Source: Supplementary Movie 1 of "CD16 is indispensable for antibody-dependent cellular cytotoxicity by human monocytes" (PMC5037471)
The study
The authors isolate human blood monocyte subsets that do or do not carry the Fc receptor CD16, mix them with tumour or virus-infected cells with or without specific antibody, and test whether and how the monocytes act on these targets (antibody-dependent cellular cytotoxicity assays).

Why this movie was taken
It follows the two cell types directly, alongside bulk release assays. Adherent SKBR3 human breast adenocarcinoma cells, grown to 70-80% confluence, were incubated for 30 min with trastuzumab (anti-HER2, 10 µg/ml) and washed; FACS-sorted CD16+ monocytes were then added. Single-panel brightfield, no fluorescent marker, inverted Olympus IX81 with FV-1000 system, 200x, 37 °C and 5% CO2. Images were taken every 20 s for up to 2 h; the text gives 1.5 h for this movie. The file is small (134 by 76 pixels), with no clock or scale bar seen in the two frames checked; the exact time per frame in the file is uncertain.

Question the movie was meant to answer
How do the added monocytes and the antibody-coated SKBR3 cells behave towards each other over time, and does the appearance of either cell type change?

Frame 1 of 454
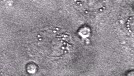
The system is an antibody bridge between two human cells. SKBR3 breast cancer cells carry very high levels of HER2, and the trastuzumab left after washing should coat their surface with its Fc tails outward. CD16 on the added monocytes binds those tails; in other work, clustered CD16 signals through the ITAMs of its FcRγ partner and Syk to drive actin remodelling, firm adhesion, cytokine release, and engulfment or killing. The movie asks whether contact forms and lasts, and whether either cell then changes.

At the start, the SKBR3 cells look well spread and intact. The central one is so thin that it barely bends the light, and shows mainly as bright granules, probably lipid droplets or vesicles, around a smoother region that may be its nucleus. No blebbing, shrinkage or swelling is evident. The small, round, refractile cells are most likely monocytes, still thick and little spread, as expected soon after settling. One lies beside the granule-rich side of the central SKBR3 cell, with a small knob next to it that could be an early protrusion, a bleb or attached debris. Because the tumour cell's thin margin is hard to trace, this monocyte may already touch it, but one frame cannot show binding. Antibody and CD16 are themselves invisible here.

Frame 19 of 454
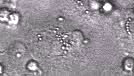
The monocyte beside the central SKBR3 cell has crawled toward the tumour cell's granule-rich region and begun to flatten against it. Its body moves about half a cell diameter over the interval, then in the last few frames loses its bright, refractile look and becomes a low dome abutting the granules. Those granules stay sharp and other monocytes stay bright, so focus drift is unlikely. Actin-driven spreading probably thins the cell, fitting CD16 engaging the trastuzumab coat, although integrin adhesion alone could look the same. The knob stays almost in place as the body advances, ending on the side away from the granules, so it is more likely a trailing, uropod-like tail or attached fragment than a leading protrusion.

More round cells come into view nearby, some only drifting through out of focus. The one below the SKBR3 cell slides toward the field edge, then jumps back by about half its diameter in one step and shows a short tail, so it is either motile or only loosely held. The SKBR3 granules barely rearrange, with no blebbing or swelling: contact precedes any visible damage.

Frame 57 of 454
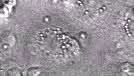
The monocyte on the central SKBR3 cell keeps spreading and stays engaged. Its separate dome is lost early, and a curved, ridge-like edge then forms and sweeps round the granule cluster, so the two cells can no longer be told apart there. This fits an actin-driven contact widening over the trastuzumab coat, but the monocyte could also have slid under the tumour cell.

The SKBR3 cell changes too: its centre gains a coarser texture and sharper relief around the smooth, probably nuclear area, and granules beside the ridge pack closer. Local thickening or early retraction would explain this, as would an overlying monocyte; there is no clear blebbing or swelling. The knob persists as a round body outside the ridge, with its link to the monocyte still unclear.

Other small cells spread as well, but off the target. The lower-right one flattens, the one below the SKBR3 cell elongates and flattens at the field edge, and an already flat cell carrying a bright dot creeps away from the opposite margin. Spreading here is therefore not in itself proof that a monocyte has met antibody.

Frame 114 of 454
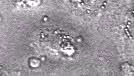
The monocyte contact on the central SKBR3 cell now contracts instead of widening further. The broad ridge first brightens into a lens-shaped body, then rounds up around some granules and ends as a compact, lobed, highly refractile mass that has shifted along the tumour cell's granule-rich side. Actomyosin contraction and ruffling of a monocyte gripping the antibody-coated surface would explain this; a phagocytic cup taking in tumour material, or local blebbing of the SKBR3 cell itself, would look similar. The ridge was therefore a passing phase of an active contact.

The knob swings in and out and briefly elongates while staying close by, which favours a tethered tail or fragment. Brighter streaks along the tumour cell's lower side suggest membrane folding under tension, but its outlying granules hold position, so any damage remains local.

A second monocyte crawls steadily toward the SKBR3 cell from below, rounding as it comes, with a small body now beside its tumour-facing edge.

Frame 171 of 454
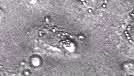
The contact on the SKBR3 cell now holds rather than spreads: the refractile mass stays on the same spot while its lobes keep changing shape, then tightens into a smoother dome with a sharper edge and granules at its inner side. Continuing actomyosin activity in a monocyte anchored to the antibody coat would do this. Partial engulfment or a local bulge of the tumour cell still fits too, since no boundary separates the two.

The SKBR3 cell's lower side keeps a bright ridge, which becomes more continuous, probably membrane folded under tension or early retraction. Most granules keep their order, and neither swelling nor generalised blebbing appears.

The second monocyte stalls just short of this side and stays round, so approach has not yet led to spreading. The small body on its tumour-facing edge drifts round it and away, so it was not a leading protrusion. The knob by the granules keeps pivoting, as does a similar body at the opposite margin; tethered fragments or platelets now seem likelier than a uropod.

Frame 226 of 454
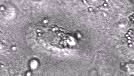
The monocyte contact is still active and now remodels again. The refractile mass first extends outward past the SKBR3 cell's lower edge, then pulls back, shrinks and shifts toward the knob, leaving coarse granules where its inner part had been. A monocyte anchored to the antibody coat, pushing out and then retracting by actomyosin contraction, would do this. Granules newly exposed or drawn into the site could be tumour-cell vesicles, the monocyte's own phagosomes or membrane it has nibbled off (trogocytosis, known for Fc receptors elsewhere); brightfield cannot tell these apart. A tumour-cell bleb extending and retracting also remains possible.

The SKBR3 cell's lower border becomes a longer, sharper line running up to the contact, suggesting a thickening or retracting margin. Its smooth central area and outlying granules persist, so there is still no sign of lysis.

The knob drifts out of focus, returns and ends against the mass, which supports a loose tether. The second monocyte stays round and edges slightly away, so nearness alone has not triggered spreading.

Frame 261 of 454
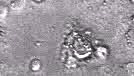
The central SKBR3 cell abruptly loses its spread shape and collapses toward the side where the monocyte was attached. Up to the frame before, its granules and smooth centre persist while the refractile contact pulses, extending toward the lower border, pulling back, and pushing out short points just before the end. Within one recorded interval, about 15-20 s, the tumour cell then gives up most of its former area and becomes a compact, coarse, ridged mass ringed by bleb-like lobes.

Such speed suggests that its adhesions let go almost together and existing tension pulled it in. The blebbing fits a dying cell, and CD16-triggered killing is plausible. In other cells, however, partial loss of adhesion is enough to trigger actomyosin-driven rounding [PMC10165398], so mechanical detachment fits as well, and brightfield cannot show membrane rupture. The second monocyte shifts only slightly and the upper-left neighbour changes no more than usual, so a field shift or long recording gap is unlikely. The small body at the opposite margin vanishes as the cell collapses, as a tethered fragment would.

A round, refractile body now abuts the mass, probably the attacking monocyte re-rounded, or a large bleb. The second monocyte remains apart, so collapse did not require its contact.

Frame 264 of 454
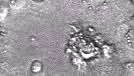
The collapsed SKBR3 cell is still mechanically active: lobes around its rim keep changing shape while the core holds together. The bright crescent at its lower edge keeps its orientation, so the changing outline is not simply the cell rolling over. Cycles of cortical detachment and actomyosin contraction would drive such blebbing, as in apoptotic cells elsewhere. If so, the cell still has ATP and some membrane integrity, which fits dying better than completed lysis, though brightfield cannot confirm either.

The whole mass then slips further from the area it vacated, while the second monocyte and the right-hand granules barely move, so its remaining anchorage is probably weak. A thin strand on its upper side could be a retraction fibre or a stretched bleb.

The refractile body beside it travels with the mass and becomes more irregular and lobed. It is therefore probably attached, but a ruffling monocyte and a large tumour-cell bleb remain equally possible. The second monocyte stays round and uninvolved.

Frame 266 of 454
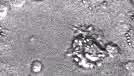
The collapsed SKBR3 cell goes on blebbing while creeping further from the ground it vacated. The loose lobes along its lower side join into a more continuous, scalloped rim, and a faint, thin-walled bulge appears on its upper side beside the strand, which is now lost among several small lobes. Pressure-driven blebs that inflate and are then reinforced by actomyosin would do this, so the cell probably still has energy and a partly sealed membrane. The core and its bright crescent stay recognisable, the crescent tilting only slightly, so the body shifts with little rotation.

One small point on the trailing side stays nearly in place as the main edge moves away, probably a remaining adhesion or retraction fibre.

The attached body becomes rounder, with a sharper dark border and a narrower junction to the mass. This slightly favours a separate, re-rounded monocyte still holding on, though a necked tumour-cell bleb would look alike. The second monocyte stays put.

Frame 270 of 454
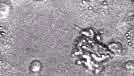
The collapsed SKBR3 cell is still blebbing and contracting, now less evenly around its rim. On its upper side the faint, thin-walled bulge disappears and thicker, curved lobes take its place, as expected if actomyosin rebuilds under a bleb and pulls it in. On the lower side the scalloped rim breaks up into separate lobes that push outward. The core takes on oblique ridges, probably cortex folding under tension, while the bright crescent persists. The cell therefore still seems mechanically active, with no sign of final lysis.

Its last anchorage appears to be giving way: the small trailing point, earlier nearly fixed, is now drawn in with the mass. A thin, straight strand from the upper side still points toward the vacated ground, its outer end nearly still, which favours a retraction fibre over a stretched bleb.

The attached body moves along with the mass and dulls slightly, perhaps flattening or leaving focus, so its identity stays open. The second monocyte remains round and uninvolved.

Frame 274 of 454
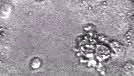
The collapsed SKBR3 cell shifts from broad, even blebbing to pushing out longer lobes at opposite ends, while its position barely changes. On its upper side the curved lobes give way to a finger-like protrusion, which then shortens into a rounded, necked bleb. On its lower side a small lobe lengthens into a beaded projection. Pressure escaping through weak cortex, with actomyosin tightening the neck, would do this. Narrowing lobes like these can precede fragmentation in apoptotic cells elsewhere, but nothing has pinched off here.

The straight upper strand is lost early, which fits a retraction fibre letting go or being drawn in.

The core sorts into a coarse, granular part and a smoother oval between the dark upper arc and the bright crescent. The oval is probably the nucleus or a large bleb; an overlying monocyte is also possible.

The attached body becomes more ragged but stays attached. The second monocyte moves slightly yet stays round and apart, while the lower-right one dims, perhaps flattening again.

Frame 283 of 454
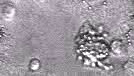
The collapsed SKBR3 cell is still blebbing in place, and its lobes prove reversible. The necked upper bleb is drawn back early into a rounded outline instead of pinching off, then a fainter, peaked protrusion rises there. The beaded lower projection also shortens, and a longer arm then extends beneath the attached body. Repeated cortical weakening followed by actomyosin retraction would do this, so the cell probably still has energy and a partly sealed membrane. The retraction weakens the earlier hint of imminent fragmentation.

In the core, the smoother oval loses its clear inner boundary and becomes a broader, finely granular zone under the dark arc. A nucleus or bleb shifting within the mass, or simply a change of focus, could explain this.

The attached body swells into a rounder form with a distinct border, roughly the size of the second monocyte. This modestly favours a re-rounded monocyte still touching its target, though a large bleb remains possible. The second monocyte drifts slightly but stays round and apart.

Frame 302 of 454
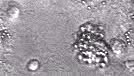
The collapsed SKBR3 cell stays in place and draws its long projections back in, becoming a more compact, lobed mass. The arm beneath the attached body first keeps a bead at its tip, then shortens until the bead sits on the lower rim. The peaked upper protrusion sinks as a curved finger rises beside it and then merges into a blunt, knobbly cap. Actomyosin pulling in pressure-driven blebs would do this, so the cell is probably still energised. Nothing visibly pinches off and the mass does not swell or fade, so neither fragmentation nor lysis is evident.

The dark arc persists and now slants toward the attached body, probably a deep fold or the boundary between two lobes. That body broadens and blurs, turns ragged, then rounds up again with a grainy interior while staying beside the arc. Such reshaping fits a ruffling monocyte, but a bleb is not excluded.

The lower-right cell again shows a clear outline, without contact. Beyond the vacated ground a granule cluster, probably a neighbouring SKBR3 cell, advances into the field by about a third of a monocyte diameter. The second monocyte remains round and apart.

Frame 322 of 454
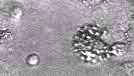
The attached body re-engages the collapsed SKBR3 cell, and their junction tightens. The body first rounds up with a grainy interior, sends a short extension toward the tumour cell's lower rim, then presses against that side. By the end it has flattened into an elongated, coarse form whose dark upper border runs into the mass's dark fold, so the two can no longer be separated there. Rounding, reaching and re-spreading favour a live monocyte gripping the antibody-coated surface, though a large bleb being drawn back in would also merge. No cup or engulfed material is visible.

The tumour cell becomes rounder, studded with many short lobes, and its lower bead is lost into the rim. On its upper side a finger rises, swings outward and bends into a hooked lobe. Bleb turnover therefore continues, so the cortex is probably still energised, without visible fragmentation or lysis.

The second monocyte shifts by about half its diameter but stays round and apart, so it is loosely held or motile without engaging; the lower-right cell loses refractility, perhaps flattening or leaving focus.

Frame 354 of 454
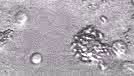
The attached body rounds up again almost at once, so the merger with the collapsed SKBR3 cell described in the last note was brief and not lasting engulfment or fusion. It flattens once more, then ends round and coarsely granular with its own dark border, still touching the tumour cell. Repeated gripping and rounding without letting go favours a live monocyte held by antibody or integrins over a bleb, though brightfield cannot prove it.

The SKBR3 cell keeps blebbing. Its hooked upper lobe stretches into a finger, then shortens into a rounded lobe, while a beaded arm grows from the lower side below the monocyte and ends as a knob beside a smooth, pale zone. That zone could be a thin-walled bleb, or simply video compression. The dark fold also fades, probably as the cortex reshapes or the focus changes. Faint straight lines begin to show across the vacated ground, possibly retraction fibres.

Late in the interval a bright lobe rises at the upper rim, and by the end a small refractile body sits clear of the mass there. It could be a bleb or fragment leaving the cell on a thin tether, or a platelet that only touched it. The second monocyte drifts slightly but stays apart.

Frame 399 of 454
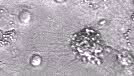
The attached body now pulls away from the collapsed SKBR3 cell without fully letting go. It first flattens and broadens against the tumour cell, then moves outward by about half its diameter, mostly over the second half of the interval, leaving a smooth zone bounded by a thin, dark line between them. Because this edge persists and lengthens as the two separate, the pale zone I suspected might be compression is probably real. It could be a membrane sheet or tail stretched by a monocyte crawling off while antibody or integrins still hold it, or a large thin-walled tumour-cell bleb. The body ends coarser and lobed, so its identity remains unproven.

The SKBR3 cell draws in its beaded lower arm and becomes a slightly more compact mass covered in short, still-changing lobes. Continued cortical contraction would do this; there is no swelling, fading or clear fragmentation to mark final lysis. Fine straight lines across the vacated ground grow clearer and keep their places, as retraction fibres or new filopodia gripping the dish would.

The small body above swings out, merges with the upper rim and reappears at the same spot several times, so it is probably tethered to the tumour cell rather than free. The second monocyte stays round and apart.

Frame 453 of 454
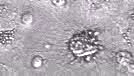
The probable monocyte stops moving off: it shifts outward slightly, returns, and ends close to where it began, rounder and with a grainy interior. The collapsed SKBR3 cell moves instead, back toward the ground it vacated by about a third of a monocyte diameter. The smooth zone between them disappears early, leaving a dark strand that stays visible until a few frames before the end. This favours a membrane tether stretched between two separate cells over a large bleb, though which cell made it is unknown, and complete release is unproven.

The tumour cell loses its larger lower lobes and becomes a compact, rounded mass with folded ridges. Fine straight fibres now radiate around it, longest across the vacated ground, and hold their places for many frames. They are probably retraction fibres or filopodia gripping the dish, and tension along them could draw the cell back. Blebbing thus gives way to tighter contraction and some grip on the dish, without fading, swelling or fragmentation.

The movie therefore shows prolonged contact followed by collapse, consistent with antibody-dependent killing, but death, CD16 dependence and even irreversible damage are not demonstrated. The second monocyte stays round and apart. The small body at the upper rim keeps swinging out and back, as other fragments or platelets drift nearby.

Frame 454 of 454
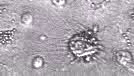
The SKBR3 cell itself hardly changes in this last frame step: its core, ridges and bright crescent keep their places, as expected of a cell that is now compact and slow. The small bright body at its upper rim swings outward and seems joined by a narrow neck. The same body has repeatedly left and rejoined this spot, so it is more likely a tethered fragment or old bleb than a newly inflated one, and gives no evidence of renewed blebbing. The fine spikes look longer, but sharper image coding could explain that, so I would not call it growth.

The probable monocyte beside the tumour cell holds its distance, with a clearer border and a faintly scalloped near edge that may be ruffling. No strand now spans the gap, though a thin tether could be unresolved. The second monocyte stays round and apart, while a separate fragment or platelet floats over the vacated ground. The tumour cell has not faded, swollen or broken up, so its final lysis remains unshown.

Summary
Trastuzumab coats HER2-rich SKBR3 cells, and CD16 on monocytes can bind its Fc tails. In other work, this triggers firm adhesion, trogocytosis, engulfment or killing. The file holds about 363 distinct images, because every fifth frame nearly repeats the one before. They would span 2 h at the stated 20 s per image, but the text gives 1.5 h, so times are ranges.

One monocyte crawls to the central SKBR3 cell and flattens against it by frame 19 (4-5 min). A broad contact (frame 57, 11-15 min) then tightens into a refractile mass (frames 114-226, 23-60 min). This mass could include tumour-cell membrane. The SKBR3 cell stays largely spread, with local folding at its lower margin.

Between frames 260 and 261 (52-70 min), in one recorded interval, the SKBR3 cell collapses into a blebbing mass. It slips a further monocyte diameter from the vacated ground by frame 274. An attached body, probably the monocyte, repeatedly rounds and flattens against it (frames 283-354), then moves off by half its diameter (by frame 399), leaving a strand. The tumour cell ends compact, ringed by fine fibres and shifted partly back (frame 454, 90-120 min), without visible fragmentation or lysis. A second monocyte, round from about frame 73, never engages.

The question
The movie answers partly. It clearly shows that monocyte behaviour and tumour-cell shape change. One monocyte approaches and spreads (frames 1-57), and a long, changing contact follows (frames 114-226). The tumour cell then rounds and blebs (frames 261-322), and the probable monocyte separates or nearly separates (frames 354-454). The monocyte changes from refractile and round to flattened and, if its identity is right, back to round but grainier.

Contact precedes collapse, which fits antibody-dependent killing. However, one target cell, no antibody-free or CD16-negative control and no death marker cannot establish cause or death. Mechanical detachment remains possible, since partial loss of adhesion alone can make other cells round up [PMC10165398]. Whole-cell engulfment is not seen.

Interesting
First, the SKBR3 cell tolerates long contact, lets go within about 15-20 s, then blebs. Over the last third of the movie, blebbing wanes while straight fibres appear and the cell shifts back toward its old ground. This could be slow, apoptosis-like death, or a detached cell regaining its grip. I am confident of the sequence, but not of the outcome; a shift in focus could have helped reveal the fibres. Annexin V, a caspase-3 reporter and propidium iodide, followed for several more hours, would test it.

Second, one monocyte engages while another nearby stays round, although early on a cell in its place had flattened on the dish away from the target. Sorted CD16+ cells may differ: on immune-complex-coated surfaces, non-classical monocytes migrate directionally in a CD16- and Syk-dependent way, whereas intermediate ones only spread [PMC10014541]. Or the second may simply never touch antibody-coated membrane. I am sure of the contrast and unsure why it occurs. Tracking many cells with labelled trastuzumab and subset markers would help.

Third, granules gather at the contact, and the probable monocyte later looks grainy and stays joined by a strand. It may have nibbled tumour membrane: HER2 passes from breast cancer cells to monocytes by trogocytosis in co-culture [PMC4329225]. It could go on to attack other cells. I have low confidence, because its identity through the collapse is inferred. Differently labelled membranes and HER2, with CD16 blockade and longer tracking, would test transfer and repeated attack.

